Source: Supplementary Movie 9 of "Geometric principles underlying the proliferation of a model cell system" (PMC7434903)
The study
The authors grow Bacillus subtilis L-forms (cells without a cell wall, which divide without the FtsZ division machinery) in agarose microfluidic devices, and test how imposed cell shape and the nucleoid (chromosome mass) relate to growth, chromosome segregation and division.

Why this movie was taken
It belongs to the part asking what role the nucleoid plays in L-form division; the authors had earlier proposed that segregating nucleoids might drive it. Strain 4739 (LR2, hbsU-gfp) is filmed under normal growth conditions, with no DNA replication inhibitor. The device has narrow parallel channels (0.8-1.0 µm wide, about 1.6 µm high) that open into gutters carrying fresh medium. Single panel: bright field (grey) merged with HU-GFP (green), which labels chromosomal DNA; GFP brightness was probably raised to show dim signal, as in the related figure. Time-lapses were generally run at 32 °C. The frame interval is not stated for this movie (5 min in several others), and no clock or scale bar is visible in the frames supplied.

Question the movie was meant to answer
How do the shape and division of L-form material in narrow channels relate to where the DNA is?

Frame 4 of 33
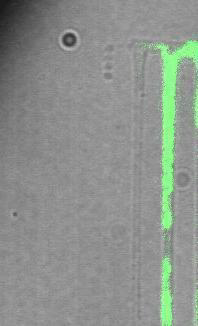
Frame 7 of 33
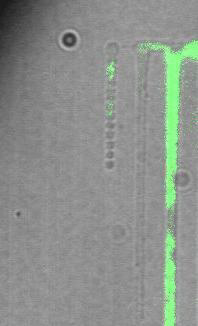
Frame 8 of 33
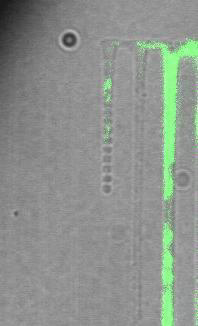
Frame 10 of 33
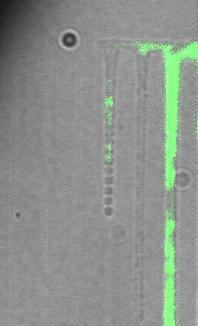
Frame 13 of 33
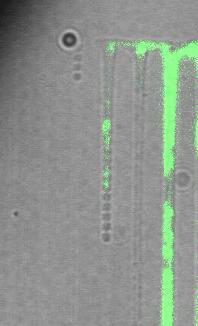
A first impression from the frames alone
Each row surges when its first HU-GFP-bearing body enters. Seen: the rows advance in bursts. The first row's leader is still between frames 3 and 4, then jumps about five unit lengths by frame 5, when the first HU-GFP patch appears in that channel. It speeds up again between frames 7 and 8, as the rounded body at the mouth disappears. The second row speeds up at frames 17-19, as its trace becomes a patch. The third makes its largest step at frames 27-28, when its mouth body disappears and HU-GFP first appears behind the beads. Inference: a bulky DNA-containing wall-less cell may jam at the funnel, then slip in once pressure passes an entry threshold and drive the DNA-poor units ahead like a piston. That would make DNA-containing cells the source of the bursts, and steady growth or steady medium flow would not be enough. A mouth body is clear only for rows one and three.

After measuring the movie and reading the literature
Bead rows surge, but DNA is not trigger
In one accidental spill, rows of wall-less bacterial beads lurched into narrow channels in a few large steps that did not track visible DNA entry and tended to fall in frames when the overfilled channel next door was pushing out more material.

In this movie wall-less Bacillus subtilis material spills from an overfilled channel, creeps along the gutter, and enters empty channels in turn as strings of DNA-poor beads. The first reader saw the strings move in bursts and proposed that a bulky DNA-bearing cell jams at the funnel, slips in, and drives the beads like a piston.

What could not be tested comes first: there is no pressure record, no membrane dye, and 5 min between frames, so order within a step, and therefore cause, is invisible. This is one event.

The bursts are partly real: clear in two of the three named rows. The first row's leader stalls at 3-4, jumps 55 px, slows, then steps 25 px at 7-8; the third row jumps 43 px at 27-28. The second row's rise, 19-20 px against 17.6 px for its own first step, is weak.

The DNA trigger is not supported. Only one of five surges (first row, 4-5) has its first visible HU-GFP in the same interval, and the DNA-rich body follows a frame later with a smaller step. The 7-8 surge follows loss of a mouth body without green. In rows two and three, green is already inside beforehand, very faintly in row three. A fourth row jumps 29 px with no visible green. The overlay is thresholded, and Fig. 5a's GFP panel shows dimmer signal, so undetected DNA is not excluded.

What pushes? The paper says the material spills from the filled channel to the right. A nucleoid gap there moves steadily toward the gutter. The second row's steps co-vary with that outflow (r=0.84, n=10, permutation p=0.005, leave-one-out 0.80-0.92). Rows one and three fail the same test (p=0.24 and 0.21) and pass only weakly with another detrending. Row one's lag controls are also not clean, its 55 px jump is out of proportion to outflow, and two gaps in the source agree only loosely. Coupling is therefore robust in one row of three. Irregular frame timing could mimic it, and a clearing jam could be its cause or its result.

The third row's patch and leader moved together at the surge, as a pushed train would; the first row at 7-8 stretched instead (leader 25 px, rear patch 14 px).

Movie 4 holds one comparable spill: a DNA-bearing continuous cell enters with no resolved stall and slows. No opened movie repeats the bead-row bursts.

Overall: a few real bursts in one accident, best read as uneven pushing by spilled material. The paper reports the spill and beads, not the bursts. Interest is low.

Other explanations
1) DNA-bulk jam and piston (first reader), about 10%. For: A 4-5 coincides with the first patch; C's mouth body disappears at its surge; C patch and leader move together. Against: 4 of 5 surges without new visible DNA entry; DNA-rich body enters A one frame late.
2) DNA-independent release of a deformable mouth body, about 35%, overlapping the best explanation. For: mouth body lost at A 7-8 and C 27-28 (2 of 5 surges). Against: not seen in B; darkness metric uninformative. It may be cause or consequence of increased outflow; zero-lag data cannot tell.
3) Uneven frame timing, about 15%. For: rows and source would speed up together. Against: row A's steps at 17-19 do not double (cross-correlation 3 and 2 px after 8), though A is slow there so the test is weak; outflow rose only 6.0 to 9.7 when A went 0.1 to 55.
4) Medium-flow pulses, about 10%. Syringe pump at 1 ml/h, no pressure record; not excluded.
5) Growth of beads alone, <5%: rows slow as they lengthen.

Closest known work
Nearest opened: PMC7434903 (source): same movie, spill-over driver stated; left as new only the step-by-step speeds and the tentative coupling to source outflow.
PMC13170230 (passages opened): S. aureus chains in tapered sub-micron channels; same question of growth versus pressure in entry; differs: walled cells, no DNA readout, no bursts reported in the passages read.
PMC9803713 (passages opened): rigid particles clogging parallel tapered microchannels; same funnel jamming; differs: non-living.
PMC9262925 and PMC6102238 (search openings only): bursts of active particles at bottlenecks; cross-talk between blocked pores. Generic parallels.
Seven searches returned no report of L-form bead trains entering channels in bursts.

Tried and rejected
Drift and duplicate check: clean. Row A cross-correlation: mis-locks at 4-5 and 8-9. Row-to-row correlations: none significant (A-B -0.33, B-C 0.36, A-C -0.57). Row A GFP front against outflow: r=0.08. Lag controls: clean in B, not in A. Second source gap: r=0.61, p=0.06. Permutation, leave-one-out and second detrending: support B, ambiguous for A and C. Mouth-darkness metric: uninformative. Movies 10 and 11: no gutter-fed bead row in the frames viewed.

